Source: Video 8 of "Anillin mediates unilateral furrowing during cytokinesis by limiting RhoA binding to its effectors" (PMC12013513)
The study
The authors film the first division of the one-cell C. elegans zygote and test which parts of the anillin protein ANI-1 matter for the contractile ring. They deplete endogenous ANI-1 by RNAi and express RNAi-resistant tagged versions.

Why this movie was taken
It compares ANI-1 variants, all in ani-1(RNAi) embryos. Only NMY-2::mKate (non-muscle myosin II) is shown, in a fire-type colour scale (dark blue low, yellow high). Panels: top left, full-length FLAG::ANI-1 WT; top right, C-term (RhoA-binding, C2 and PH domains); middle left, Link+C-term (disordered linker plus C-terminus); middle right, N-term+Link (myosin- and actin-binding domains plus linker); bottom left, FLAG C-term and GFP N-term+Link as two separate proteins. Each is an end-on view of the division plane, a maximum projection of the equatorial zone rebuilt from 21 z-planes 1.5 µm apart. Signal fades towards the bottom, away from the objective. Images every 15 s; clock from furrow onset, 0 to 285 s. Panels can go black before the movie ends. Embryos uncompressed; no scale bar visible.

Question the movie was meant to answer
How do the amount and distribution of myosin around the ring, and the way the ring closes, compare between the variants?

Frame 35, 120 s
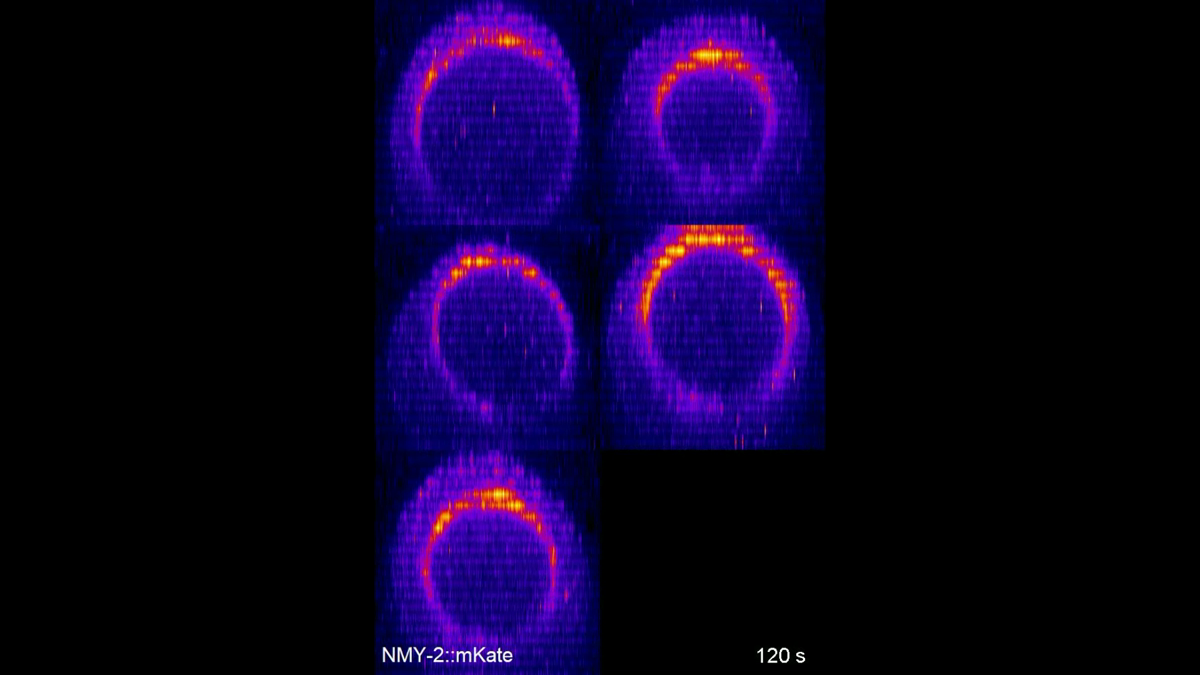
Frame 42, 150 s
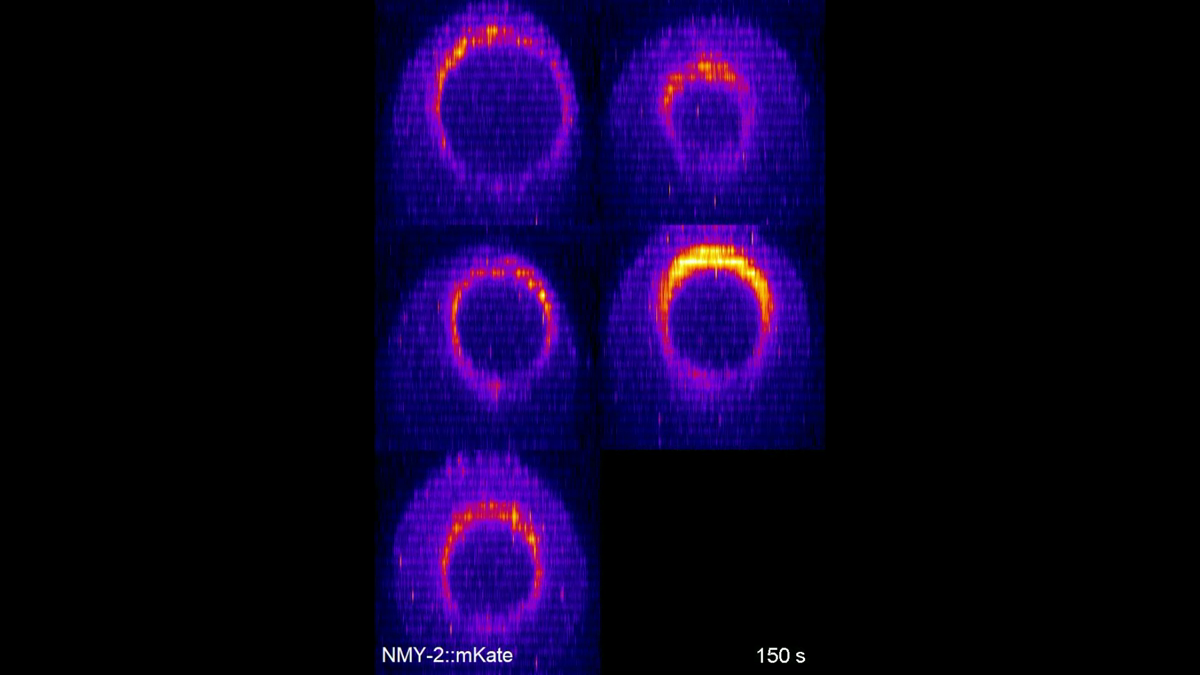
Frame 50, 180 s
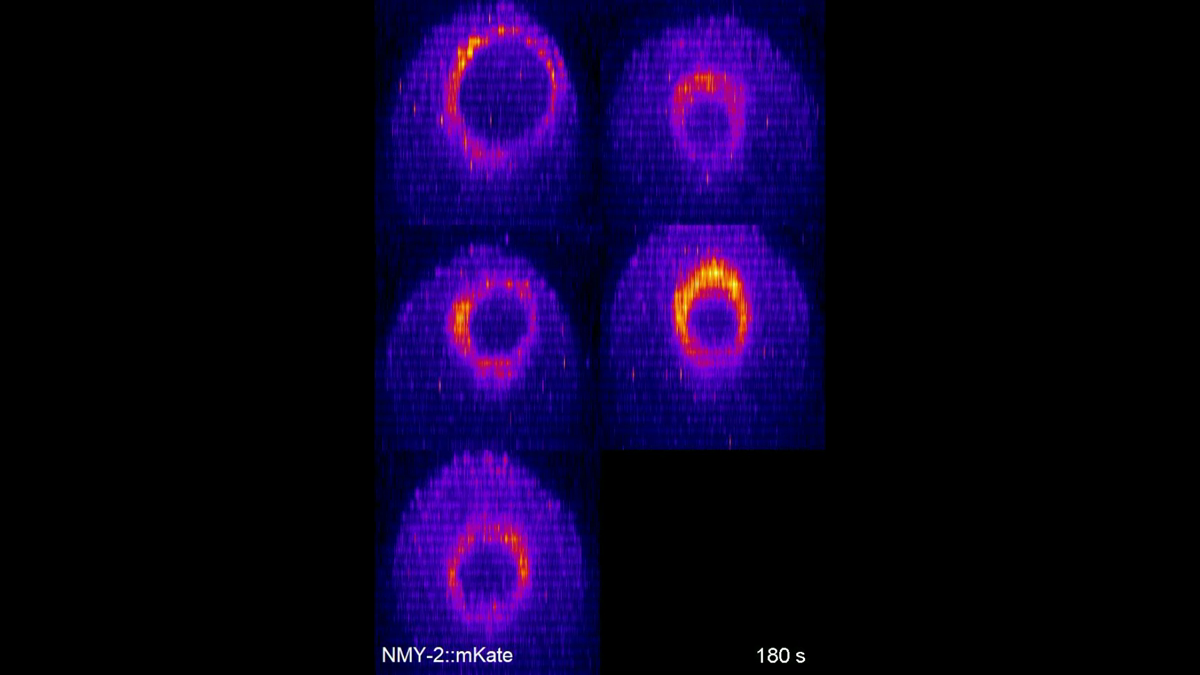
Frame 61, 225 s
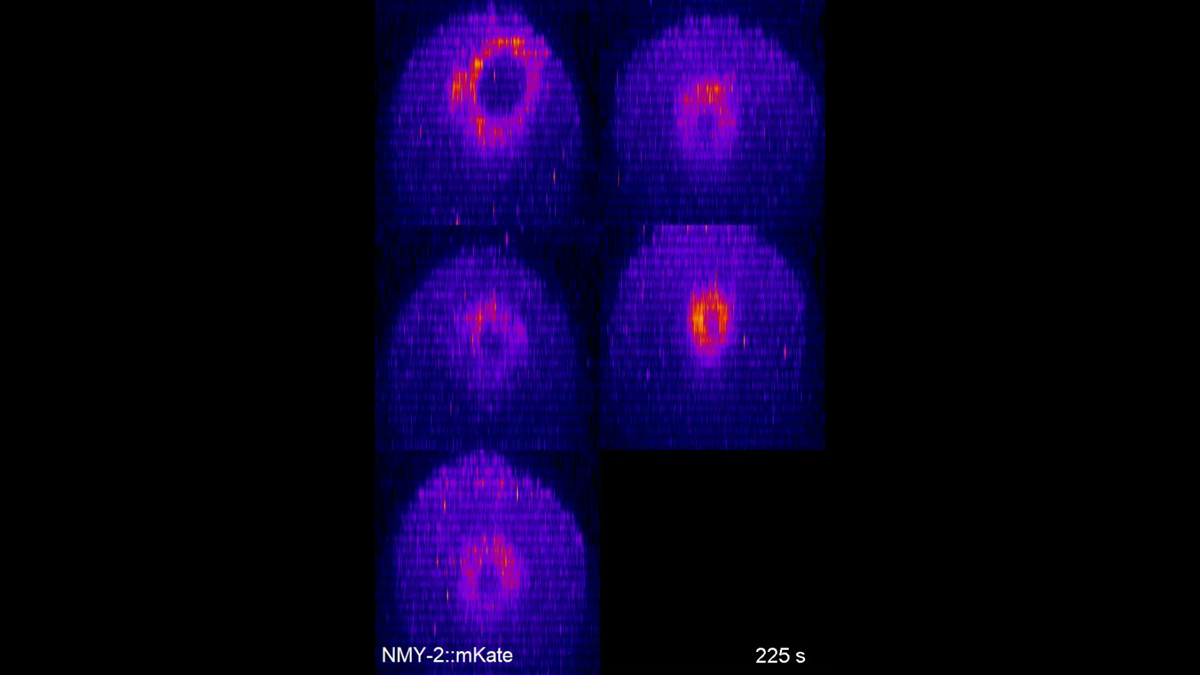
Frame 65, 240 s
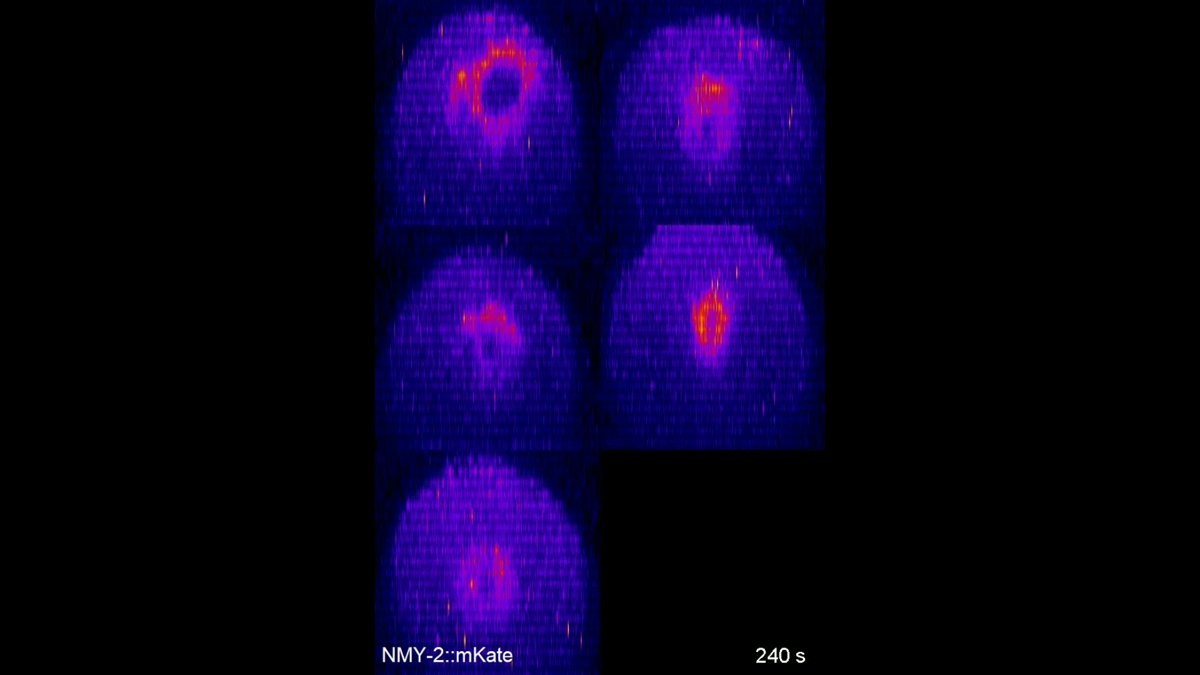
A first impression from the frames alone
The separate C-terminus appears dominant: with it present, N-term+Link zygotes do not build the very bright myosin crescent. Seen: N-term+Link alone builds a thick, very bright near-side crescent (about 135-180 s). The two-protein zygote carries N-term+Link too, but never approaches that level; its ring peaks around 120-135 s, near C-term brightness, then dims. It also shares C-term's near-concentric closure. Established: the C-terminus binds active RhoA and membrane. Inference: a C-terminus not joined to the linker may limit RhoA signalling to myosin, for example by occupying or sequestering active RhoA, whatever else is present. The earlier notes treat the two-protein zygote mainly as a failed rescue; it can also be read as an epistasis test in which the C-terminus overrides the high-myosin state. One embryo each, with unknown expression and a GFP rather than FLAG tag on the second fragment.

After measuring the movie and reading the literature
Anillin's C-terminus lowers myosin; "dominance" is overstated
In one filmed worm zygote, carrying anillin's two halves as separate proteins gave a much dimmer myosin ring than the front half alone, but the paper's counts of about 20 zygotes per strain put the two-protein rings in between, and the simplest reading is that the rear half restores a lost brake rather than overriding the front half.

The key tests for dominance do not exist: nobody shows the two-protein strain with a RhoA-binding-dead C-terminus, its active RhoA, its blot, or its direct statistical comparison with either half. What follows is limited by that.

The contractile ring of a C. elegans zygote carries a limited amount of myosin because anillin (ANI-1) restrains it. The first reader saw that a zygote with anillin's C-terminus and N-term+Link half as two proteins lacks the bright near-side crescent of N-term+Link alone, and proposed that the C-terminus is dominant.

The sight is real in the one zygote filmed per strain. After inverting the colours and fitting the ring, N-term+Link peaks at a total of 615 units, the two-protein ring at 338 and C-term at 325. At matched radius (55 px) they are 596, 305 and 284. Early, at 75 px, the two-protein band mean is about halfway between C-term and N-term+Link. Near-concentric closure is shared by N-term+Link and plain ani-1(RNAi), so it tells nothing.

Dominance is too strong. Over 16-20 zygotes per strain the means I read are 1.20 for C-term (n=16), 1.39 for two-protein (n=20) and 1.63 for FLAG N-term+Link (n=20). The two-protein strain is significantly above WT; C-term is not. The authors call it intermediate. Nor is there a clear high-myosin state made by N-term+Link: depletion alone averages 2.05 (n=17) and shows a similar crescent in Video 5, although its excess in total fades to 1.1-fold late in closure.

The simplest reading is C-term rescue beside a partner that is scarcely in the ring, about a fifth or less of full-length level, a caveat the authors state. Two results go against it: the two-protein mean lies above C-term, so the partner, its GFP tag or the C-term dose may matter; and during ring assembly the partner is at the cortex at C-term-like levels.

One result favours the reader: against the tag-matched GFP N-term+Link (2.40, n=18) the two-protein mean is much nearer C-term. But lethality goes the other way (two-protein 14%, N-term+Link 16%, C-term 33%), so the C-terminus does not override whatever else is present.

Occupation of active RhoA is the paper's own conclusion. The binding-dead C-terminus fails to lower cortical myosin but also leaves the cortex, so occupation and recruitment are not separated.

Verdict: a true sight already plotted in the paper; C-term rescue about 70%, dominance about 8%.

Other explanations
1) True dominance: C-term overrides an N-term+Link gain of function. For: against the tag-matched GFP NL (about 2.40) 2P lies only about 16% of the way up from FLAG C-term. That scale mixes tags: GFP C-term alone is about 1.62. Against: NL shows no clear gain over depletion (FLAG 1.63 vs 2.05, lower; GFP 2.40 vs 2.05, t about 1.7); 2P is * above WT; and 2P lethality (about 14%) is like NL (about 16%), not C-term (about 33%). About 8%. 2) Choice of embryos exaggerates the gap: movie NL/WT 1.96 at 55 px vs about 1.52 in Fig. 6A means; 2P/WT 1.0 vs about 1.30. This contributes (about 85%) but does not explain a whole difference that is also in the means (FLAG NL vs 2P t about 2.4, by eye). It can act alongside any other explanation. 3) Active antagonism or weak inhibition by N-term+Link, lower C-term dose in the double strain, or the GFP tag (GFP::WT about 1.64 vs FLAG::WT 1.07) explains 2P above C-term: about 20% as the main story; not separable with these data. 4) Display or timing artefact: about 2%; the gap holds at matched radius and saturation would shrink it.

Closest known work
PMC12013513 (opened, the source) is the nearest: same strains, same measure, same RhoA-effector-blocking mechanism. It calls 2P intermediate and a failed rescue of asymmetry, not dominance. What is left as new is only a cross-figure comparison with the tag-matched GFP NL strain. PMC10709429 (opened by keyword; one Methods passage returned): ani-1 knockdown and asymmetric closure; no two-fragment test in what I read. PMC3325936, PMC5230765, PMC6063732 (abstracts only): anillin-Ect2 in human cells, anillin phosphorylation, ring component amounts in C. elegans; none a separate-halves test as far as the openings show. PMC12077230 (spotlight on the source): not in the open collection. Six searches showed no other separate-halves anillin test.

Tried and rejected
Saturation, timing and repeated frames as the cause of the gap: rejected by matched-radius comparison. Concentric closure as evidence for C-term dominance: rejected, NL and ani-1(RNAi) share it. 'Additive rescue', my first wording: withdrawn, since two partial rescues that add would put 2P below C-term, and it is above. Two-protein strain in Video 4: not found among its panels. Video 7 viewed by eye only. Two-protein expression on the uncropped blots: no lane. By-eye t values are guides, not tests.

